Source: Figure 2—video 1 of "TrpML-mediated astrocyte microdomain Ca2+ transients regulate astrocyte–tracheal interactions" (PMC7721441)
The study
The authors image calcium near the membrane of astrocytes in the central nervous system of Drosophila larvae, and test which neurotransmitters, receptors and ion channels affect local (microdomain) calcium signals in the fine astrocyte processes.

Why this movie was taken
It belongs to a test of the TRP channel family, using mutants or astrocyte-specific RNAi. The label reads trpml, a loss-of-function mutant of the channel TrpML; the caption does not name the allele (probably trpml1). The nervous system was acutely dissected from a third-instar larva and the ventral nerve cord filmed live. Astrocytes express the membrane-tethered calcium sensor myr-GCaMP5a (alrm-Gal4 driver), brighter when calcium rises. Single greyscale panel; per the methods, one focal plane on a spinning disk confocal microscope, 40X water objective, 300 ms exposure. No drug is mentioned for this movie. The printed clock runs from 0 to 363 s over 156 frames, about 2.3 s apart. No scale bar is visible in the frames shown.

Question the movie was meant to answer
What calcium activity, if any, do astrocytes show in a trpml mutant, where, how often and for how long?

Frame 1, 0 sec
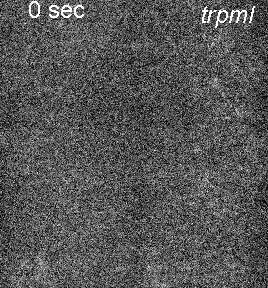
The system is the astrocyte network of the larval ventral nerve cord. In Drosophila, astrocyte cell bodies sit at the border between neuropil and cortex and send fine processes in among the synapses (PMC8987577), where they take up transmitter and sense neuromodulators. In wild-type larvae these processes show brief, local calcium rises without an added stimulus, distinct from the whole-cell responses that tyramine and octopamine evoke through the TRP channel Wtrw. In mammalian astrocytes some such spontaneous signals need calcium entry through another TRP channel, TRPA1, and others use mitochondrial calcium (PMC8533159). TrpML is best known from late endosomes and lysosomes, but in human cells TRPML1 supports both calcium release and entry across the plasma membrane (PMC5087663), so how it might act near the astrocyte membrane is an open question. This mutant tests whether the local events need it. Because the mutation affects every cell, any loss would not by itself place the requirement in astrocytes.

At the start, most of the network appears to be at low calcium, with myr-GCaMP5a barely above noise. The brighter flanks beside a dimmer middle are probably the process-filled neuropil on either side of the midline. One compact point in the lateral neuropil on one side already stands clearly above noise, and a fainter one lies nearer the midline on the same side. The stronger point could be a microdomain event caught after its onset or a dense piece of membrane; only a decay can tell.

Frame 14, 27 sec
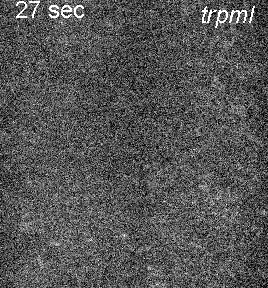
The astrocytes run several small, local calcium signals in this first half minute, although most of their processes stay near rest and no whole-cell response occurs. The lateral point that was bright at the start falls back to baseline by about 8 s. That fast decay fits a microdomain event whose calcium is pumped out or diffuses away, and a weaker rise returns close by at 22–27 s. The fainter point nearer the midline on that side stays visible throughout, so it could be repeated calcium entry or a membrane-rich branch.

On the opposite side two new sites switch on. One, in the lateral neuropil, brightens from about 10 s and is strongest at 22–27 s. The other, a compact spot beside the midline and farther along the cord, appears at 15–17 s and is well above noise by 25–27 s. Each begins at its own time, which favours independent local triggers.

A broad, diffuse patch in the neuropil on the first side only wavers, as expected for dense membrane at resting calcium. Some microdomain signalling therefore seems to survive without TrpML, if these rises also decay.

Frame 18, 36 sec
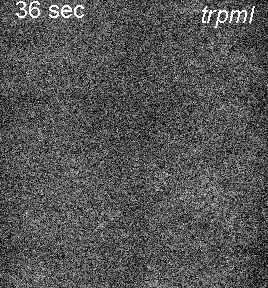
The astrocytes end several of the signals that began in the previous interval, supplying decays that support reading them as microdomain events. The spot beside the midline holds its full myr-GCaMP5a signal through 32 s and has dropped to about half by 36 s, some 20 s after it appeared. The lateral site on the same side falls from its peak at 27 s to baseline by 34–36 s. Between them, a weaker point that grew from about 25 s peaks at 32 s and is also lost by 36 s.

These sites started at different times but fade together, so a shared slight focus change has to be considered. It is the less likely reading: the resting texture of the neuropil stays the same while they fade, and the faint point on the other side of the cord remains visible. More probably calcium entry stops at each site and clearance takes over, although movement of a single branch cannot be excluded.

No signal spreads into neighbouring processes and no whole-cell response develops. Weak local signalling therefore probably persists without TrpML.

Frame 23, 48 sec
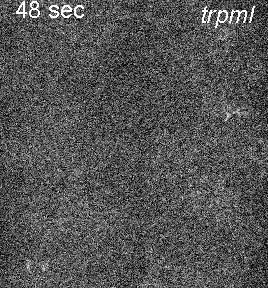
Astrocytes now start several local calcium rises within a few seconds, the most distinctive being a short, forked stretch of fine process in the lateral neuropil on one side. It brightens well above noise by 48 s. Faint streaks appear there at 46 s and nothing distinct before, so the rise takes only one or two frames. Its branched outline suggests calcium is rising along connected twigs, while the processes around it stay dim. That confinement favours a microdomain event over a whole-cell response.

On the opposite side, farther along the cord, two small neighbouring spots rise from 41–43 s to a peak at 48 s, and two more sites nearer the midline brighten at 41–46 s, one of them an elongated process. The midline-side spot from the previous interval is back at baseline by 41–43 s, while the long-visible point on the first side brightens again at 41 s and then starts to fade.

Four or so sites becoming active together could be chance or a shared stimulus such as a burst of neuronal activity; one cluster cannot decide. Calcium probably enters or is released by routes other than TrpML, which this movie cannot identify.

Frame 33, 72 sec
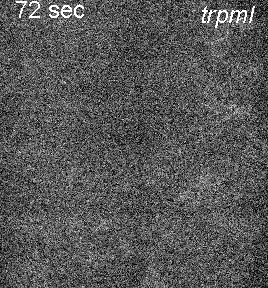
The astrocytes go on producing local calcium rises at separate sites without a whole-cell response. The sharp forked signal softens within about 5 to 8 s, but the site does not return to rest: a diffuse patch stays above baseline and partly sharpens again at 67 s. Prolonged or renewed calcium entry in the same twigs is the likelier reading, because this patch was not visible before 46 s.

The clearest new event is a compact spot at the lateral edge of the same side: myr-GCaMP5a is faint there at 53 s, brightest at 56–58 s, weaker at 61 s and lost by 65 s. On the opposite side, the spot beside the midline that was active around 27 s brightens again at 53–60 s, more weakly, so the same few twigs appear to be triggered twice. An elongated process that was brief at 43 s also returns at 53–62 s. The paired spots fade by about 55 s.

As these end, an oblique streak nearer the midline on the opposite side begins to brighten at 69–72 s. The staggered timing suggests independent local triggers, probably acting through channels other than TrpML, and the returns at the same places suggest preferred sites.

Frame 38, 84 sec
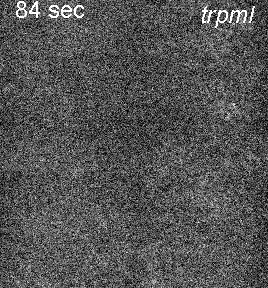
The astrocytes keep two small groups of processes active while most of the neuropil stays near resting calcium. In the lateral neuropil, the stretch that forked at 48 s remains a weak, diffuse patch and sharpens into a few small points at 81 s, with two close together at 84 s. Since the site was dim before 46 s, repeated or prolonged calcium entry explains it better than resting sensor in dense membrane, although a single branch shifting in focus is not excluded.

On the opposite side, nearer the midline, the oblique streak that began at about 69 s is now clear. It is strongest at 74–79 s and still present at 84 s. Its straight outline suggests one fine process carrying a raised calcium level for more than ten seconds, longer than the compact spot at 56 s.

A broader patch farther along the first side only wavers and is not counted as an event. The two active sites lie on opposite sides of the cord and do not spread, so they probably have separate triggers. No whole-cell response appears.

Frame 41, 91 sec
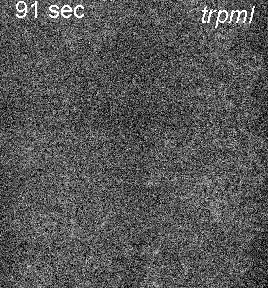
The astrocyte lets the forked region of the lateral neuropil return to resting calcium. Its signal falls from 84 s to baseline by about 91 s, and the two neighbouring points seen at 84 s are lost by 86 s. The whole episode at this site, from the sharp rise at 48 s through the weaker renewals, has therefore lasted some 40 s. This fits repeated entry that finally stops, after which calcium is pumped out or diffuses away. The two points vanish almost together, so a small movement of that branch could contribute.

On the opposite side, nearer the midline, the short oblique streak is still visible at 89 and 91 s, only slightly weaker than at 84 s. Its persistence while the other site fades argues against a general loss of focus. It could be a sustained local calcium rise in one process or a membrane-rich branch that came into the plane at about 69 s.

The broad patch farther along the first side persists without a clear rise and fall, as expected for dense membrane at resting calcium. No whole-cell response develops.

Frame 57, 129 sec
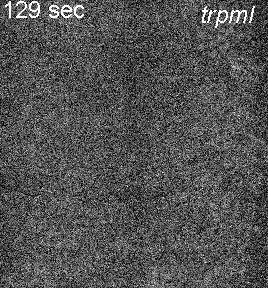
The astrocytes stay near resting calcium for most of this interval, then one small region of processes brightens. The oblique streak on the side opposite the broad patch fades and is lost by about 103 s, some 35 s after it began, and two weak signals in the same part of the neuropil at about 98–119 s are only candidates.

The new event is in the lateral neuropil, on the same side as the long-lasting broad patch and beside the edge spot that fired at 56 s. Its myr-GCaMP5a signal is indistinct at 117 s, stands out as a short, oblique streak from 119–122 s and remains at 129 s as a slightly broader patch, its brightest part a little nearer the edge, while most of the network stays dim. A rise within about 5 s that stays confined fits a microdomain calcium event in one or a few twigs, probably through channels other than TrpML. A branch shifting into focus is not excluded; a clear decay would help.

A thin streak at the lateral edge at 129 s is only a candidate. The broad patch wavers without a clear event, and no whole-cell response occurs.

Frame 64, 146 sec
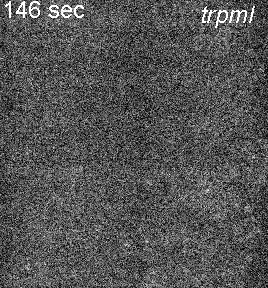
The astrocytes keep producing small, scattered calcium signals without a whole-cell response. The streak seen at 122 s is still visible as a small spot at 132 s, then sinks into the noise by 134–136 s. That supplies the decay the earlier note lacked and strengthens its reading as a microdomain event of roughly 15 s.

As it ends, two places on the opposite side brighten. Much farther along the cord a cluster of points forms at 134 s, becomes more streak-like at 139 s and fades to a small remnant by 146 s; faint signal was there beforehand, so it is only probable. At the lateral edge, a compact spot rises from 131 s, peaks at 138 s and is gone by 145 s, a cleaner rise and fall. Their distance from the first site suggests separate local triggers rather than a spreading wave.

Three further sites on the broad-patch side begin at 140–146 s: a spot beside the midline, a small group of processes more laterally, and a point inside the broad patch. All were dim before, and they still need a decay. Some local calcium signalling probably persists without TrpML.

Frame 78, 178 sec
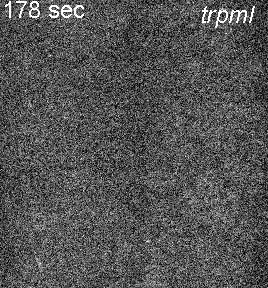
The astrocytes complete one clear microdomain event and start another, with no whole-cell response. On the broad-patch side, the small group of processes lateral to the midline that began to brighten at about 143 s stays visible as two or three connected points through 162 s and is back at baseline by 166–169 s. About 20 s at one place, with dim neighbours, fits sustained or repeated calcium entry in a few twigs. The point inside the broad patch is gone by about 152 s.

The spot beside the midline on that side behaves differently. It was absent before 140 s, and now holds a steady, weak signal throughout the interval. Permanently dense membrane at rest would not have switched on, so either prolonged local calcium entry or a branch that has moved into the plane is needed.

From about 174 s, another stretch of process in the neuropil on this side, some way along the cord from both, begins to brighten. On the opposite side, a short oblique line at 178 s lies near the site active at 134–146 s. Faint signal recurs there, so it is only a candidate.

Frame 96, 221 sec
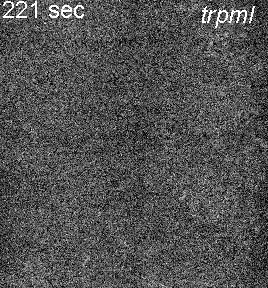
The astrocytes produce two of their clearest local calcium rises here, one after the other, while the rest of the network stays near resting calcium. The first is in the neuropil on the broad-patch side: the stretch that began to brighten at 174–178 s becomes an elongated line, one end peaking at 181–183 s and the other staying bright through 188 s, and it is lost by about 197 s. Signal moving along one process in this order fits diffusion or recruitment of calcium entry along connected twigs.

The second is beside the midline, farther along the cord on the same side. A compact, slightly spread cluster appears at 200–202 s, peaks at 204 s and is gone by about 214 s. It arises next to the weak, persistent spot, not exactly on it; that spot sharpens briefly at 185 s, stays visible through the event and fades only by 221 s. Adjacent twigs probably share a branch or a trigger, but they are not simply the same site firing again.

On the opposite side, a small streak rises at 209–211 s, peaks at 214 s and fades by 221 s. The earlier oblique line there is lost by about 195–200 s. No whole-cell response develops.

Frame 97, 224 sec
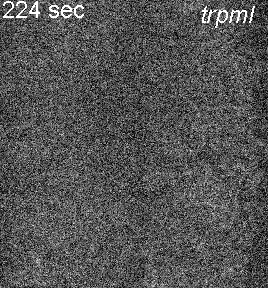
The astrocyte network stays near resting calcium over these 2 to 3 s, with no whole-cell response. The small event that peaked at 214 s on the side opposite the broad patch has ended: its myr-GCaMP5a signal fades into the noise between 221 and 224 s, as expected when calcium is cleared from a few twigs. The long-lasting spot beside the midline on the broad-patch side is no longer distinct either, so some 75 s of sustained signal there is over. Both end while the broad neuropil texture only wavers, which favours local changes over a general loss of focus.

Just on the opposite side of the midline, a faint signal begins to rise at 221–224 s. It is still close to noise and could be a new microdomain event or a fluctuation; the next seconds would have to show growth and decay.

Quiet gaps like this fit sparse, independent local triggers and do not show that signalling has stopped without TrpML.

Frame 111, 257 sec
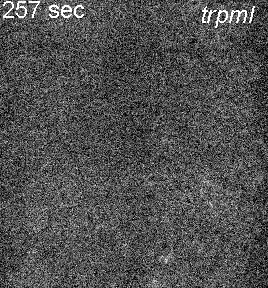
The astrocytes fire several brief microdomain events in this half minute, all local and none spreading to the whole cell. The signal that was beginning beside the midline at 224 s peaks at 226 s and is gone by about 235 s. At 237 s a compact spot flashes in the neuropil on the side opposite the broad patch, toward the other end of the cord; it is bright for one frame, weaker at 240 s and back at rest by 245 s. Another small site, at the lateral edge of that side and far along the cord, brightens at 247–252 s and fades by 256 s. Such short events are close to the frame interval, so others may be missed.

Beside the midline, farther along the cord than the broad patch and on the same side, a stronger signal then starts. Nothing distinct is there at 245 s, a compact myr-GCaMP5a spot stands out by 252 s, and at 257 s it is a slightly wider cluster. The rise within 7 s and the small outward spread fit calcium entering one twig and rising in its neighbours, probably through channels other than TrpML. Without a decay, a branch moving into focus is still possible.

Two tiny streaks inside the broad patch at 252 and 257 s are only candidates.

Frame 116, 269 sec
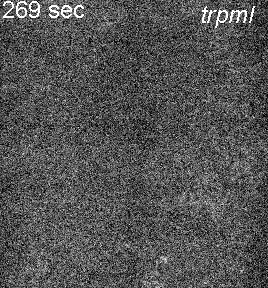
The astrocyte keeps a small group of processes beside the midline active instead of returning them promptly to rest. The cluster from 257 s changes outline from frame to frame, dimming briefly at 259 s and narrowing to a point at 264 s, but its averaged myr-GCaMP5a signal stays almost constant through 269 s. With its start at about 252 s, the signal has lasted some 17 s without a clear decay. Repeated or sustained calcium entry into the same twigs, probably through channels other than TrpML, could explain this.

A dense branch that moved into focus would also persist. However, the resting texture of the surrounding neuropil looks the same as before the signal began, so a general focus shift is unlikely and only movement of this one branch remains as an alternative.

The oblique streak inside the broad patch is lost by 261 s, and the patch stays diffuse, so that candidate gains no support. No whole-cell response develops.

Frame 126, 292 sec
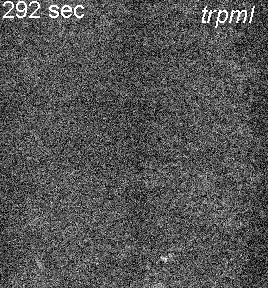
The astrocyte processes beside the midline stay bright instead of recovering, so this site no longer fits one brief event that began at 252 s. Its myr-GCaMP5a signal dips at 271–274 s, climbs to its strongest level at about 280 s, and is still high at 292 s, some 40 s after onset. Renewed local calcium entry before the previous load is cleared explains this dip and stronger return well, probably through channels other than TrpML. A membrane-rich branch that moved into focus around 250 s would also persist, but its neighbours' resting texture has not changed, so only a very local movement would do. Its length should not be taken as the duration of a single event.

On the opposite side, a small spot in the lateral neuropil rises at 280–282 s, peaks at 285 s and is almost back at rest by 292 s. Its clean rise and decay fit a microdomain event of about 10 s. Farther along that side, a faint oblique streak at 282 and 292 s lies where similar streaks have recurred throughout, so a resting branch with weak signals suffices. On the first side, a short streak at 281 s is not sustained. Calcium does not spread through the network, and no whole-cell response develops.

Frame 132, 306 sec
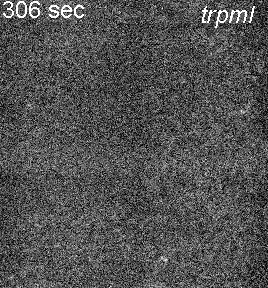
The astrocyte processes beside the midline stay visible but decline slightly. Their myr-GCaMP5a signal is a clear small cluster through 299 s, weaker by 302 s, and a smaller point at 306 s. More than 50 s after onset there is still no full return to rest, which fits repeated calcium entry; movement of that one branch remains an alternative. The faint oblique patch across the midline persists to about 302 s, then sinks into the noise, which could be a weak rise ending or a branch leaving focus.

Toward the lateral edge of the neuropil, on the same side as the midline-side site but far along the cord from it, a new microdomain event may be starting. Nothing distinct is there at 299 s. Thin streaks appear at 302 s and a small spot remains at 304 and 306 s, gaining strength, which fits calcium entering one or two twigs, probably through channels other than TrpML. The place borders the stretch that forked at 48 s, so neighbouring twigs, perhaps of the same branch, may be involved again. A decay is still needed. The broad patch only wavers, and no whole-cell response develops.

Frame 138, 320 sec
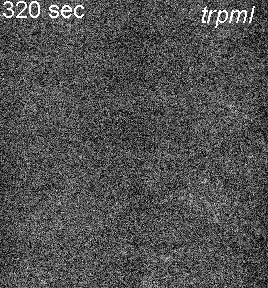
The astrocyte completes a convincing microdomain event toward the lateral edge of the neuropil, supplying the decay the last note lacked. The small myr-GCaMP5a spot strengthens to a peak at 309–311 s, lengthens toward the midline into a short line at 311 s and a dimmer, longer row of points at 313 s, then fades at 316 s; its outer part is lost by 318 s, while a faint trace of the inner part lingers until about 320 s. From the first streaks at 302 s it lasts about 14 s. The outer end leads and the inner part, which reaches into the stretch that forked at 48 s, follows. That order fits calcium diffusing, or entry being recruited, along connected twigs, probably through channels other than TrpML. It is harder to explain by a focus shift, though local movement could contribute.

The midline-side processes keep declining from the cluster seen at 309 s, but only partly: a weak signal remains at 313–316 s and still shows as a faint smudge at 320 s. An incomplete decay fits entry that is slowing rather than finished, without excluding a branch leaving focus. Small points in the broad patch at 318 and 320 s are only candidates, and no whole-cell response develops.

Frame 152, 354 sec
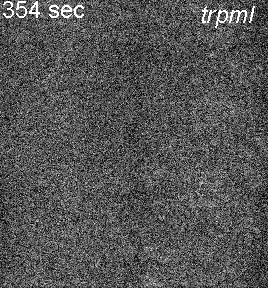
The astrocytes stay near resting calcium over most of these 34 s, with no whole-cell response, but two places show local signals. The midline-side processes active since 252 s have not finished: their weak remnant brightens again at 330–332 s, to a clear small spot, and then sinks to a low level that is still just visible at 351–354 s. A renewed rise at exactly this place, after a long decline, supports repeated calcium entry into the same twigs.

The other is at the lateral edge, on the same side as the broad patch but farther along the cord than it. A spot of myr-GCaMP5a signal grows from 346–349 s, is clearest at 351–352 s and weaker but still present at 354 s. A calcium rise in one or two twigs, now being cleared, would fit, although its contrast is low.

A weak signal close to the broad patch at about 342–351 s is only a candidate. The points in the patch at 318 and 320 s do not develop into an event, and the patch stays diffuse, as expected for dense membrane at rest. Activity this sparse fits independent local triggers and does not show whether the rate is below normal.

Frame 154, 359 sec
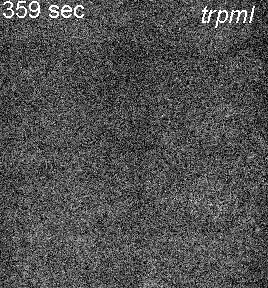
The astrocytes let their last two local signals fade over these 5 s, with no new convincing microdomain event and no whole-cell response. At the lateral edge on the broad-patch side, the spot that was clearest at about 352 s weakens steadily but is not quite gone by 359 s, as expected when calcium is cleared from one or two twigs. Beside the midline, the remnant of the site active since 252 s finally sinks into the noise. Other faint points that come and go at 354–356 s are too weak and brief to separate from noise, and the broad patch stays diffuse, so resting sensor in dense process membrane still explains it best.

Near the end of the recording, the evidence for signalling without TrpML rests on many separate rises and decays, such as those at 27 s, 48 s, 56 s, 183 s, 204 s and 302–316 s. Most lasted roughly 5 to 20 s and arose at scattered sites, which suggests that TrpML is not strictly required for microdomain signalling. Whether its loss lowers the rate or size of events needs a wild-type comparison.

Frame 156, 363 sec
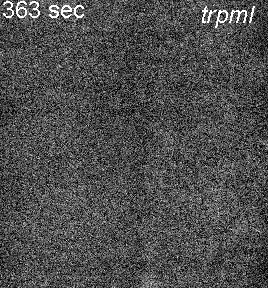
The astrocytes end the recording near resting calcium, with no new microdomain event and no whole-cell response in the last 4 s. The lateral-edge signal on the broad-patch side falls from a faint remnant at 359 s to about baseline by 363 s, giving this last event the decay it needed, about 15 s after it began. The site beside the midline is also back at rest. A tiny streak near the lateral edge at 363 s is too close to noise, and the movie stops before it could show a rise or a decay. The broad patch only wavers, so resting sensor in dense process membrane still explains it.

Over the six minutes, myr-GCaMP5a reported only local, scattered rises, about two dozen of them clear of the noise, with no sign of calcium spreading through the network. Ending in a lull is expected if separate twigs are triggered independently and infrequently, so it does not suggest that signalling has run down. Some microdomain signalling probably persists without TrpML, assuming the allele removes its function.

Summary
Larval astrocytes send fine, branched processes among the synapses of the neuropil, where calcium can rise locally without involving the whole cell. Here myr-GCaMP5a in most processes stayed near resting level, barely above noise, for six minutes. Against that quiet, small groups of processes brightened at scattered sites, about two dozen times clearly above noise. The strongest were a lateral point already lit at 0 s and gone by 8 s, a midline-side spot at 17–39 s, a forked rise at 48 s, a spot at the lateral edge at 53–60 s, an elongated process at 176–195 s, a cluster beside the midline at 200–209 s, and a signal that lengthened along a process at 302–316 s. A few sites stayed lit much longer, notably beside the midline from about 143 to 219 s and from 252 to beyond 330 s, through repeated calcium rises or a branch in focus. The resting texture of the neuropil hardly changed, so general focus drift does not explain the events. No whole-cell response or network wave appeared. Independent local triggers probably start these events, through channels this movie cannot identify, and clearance ends them.

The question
The movie answers partly. Astrocytes in this mutant still show microdomain activity: about 25 local rises in 363 s, roughly four per minute in this focal plane, on both sides, lateral and near the midline. Most last 5–20 s; a few sites stay visible for 30 s to over a minute. The best evidence is 0–8 s, 17–39 s, 48 s, 53–60 s, 122–134 s, 176–195 s, 200–209 s, 237–240 s and 302–318 s. The long signals at 143–219 s and 252–345 s are less certain as single events. The count is approximate, because the signal is low and very brief events are easily missed. The wild-type recording of the same study looks far busier, with many more sites above noise, but its resting branches also stand out about seven times better from noise. If its signal is dimmed to that level, most of its events disappear too. These two movies alone therefore fit a strong reduction without TrpML but cannot prove one. TrpML seems not strictly required, if the allele is null.

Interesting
1. Calcium signal appeared to travel along single processes. At 302–316 s the outer end brightened first, then the inner part, and at 181–188 s one end of an elongated process peaked a few seconds before the other. This could reflect diffusion from an entry site or successive channel opening. Confidence is moderate to low. Faster imaging with a co-expressed calcium-insensitive membrane marker would test it and expose movement.

2. Some sites may be triggered repeatedly. A midline-side spot active at 17–39 s returned at 53–60 s, a process on the same side was lit at 43 s and again at 53–62 s, and the site lit from 252 s dipped, recovered and rose again at 330 s. These could be hot spots with clustered channels or a persistent local stimulus. Confidence is moderate for recurrence and low for the cause. Volumetric imaging with the same marker, then mapping channels or removing external calcium, would help.

3. Several events, at 56 s, 122 s, 138 s, 302 s and 351 s, arose at or near the lateral edge of the neuropil. Neighbouring structures there, perhaps tracheae, axon tracts or the astrocyte cell bodies, might supply the trigger. Confidence is very low, because other events lay beside the midline. Labelling these structures and comparing event positions with randomised ones across many animals would test it.

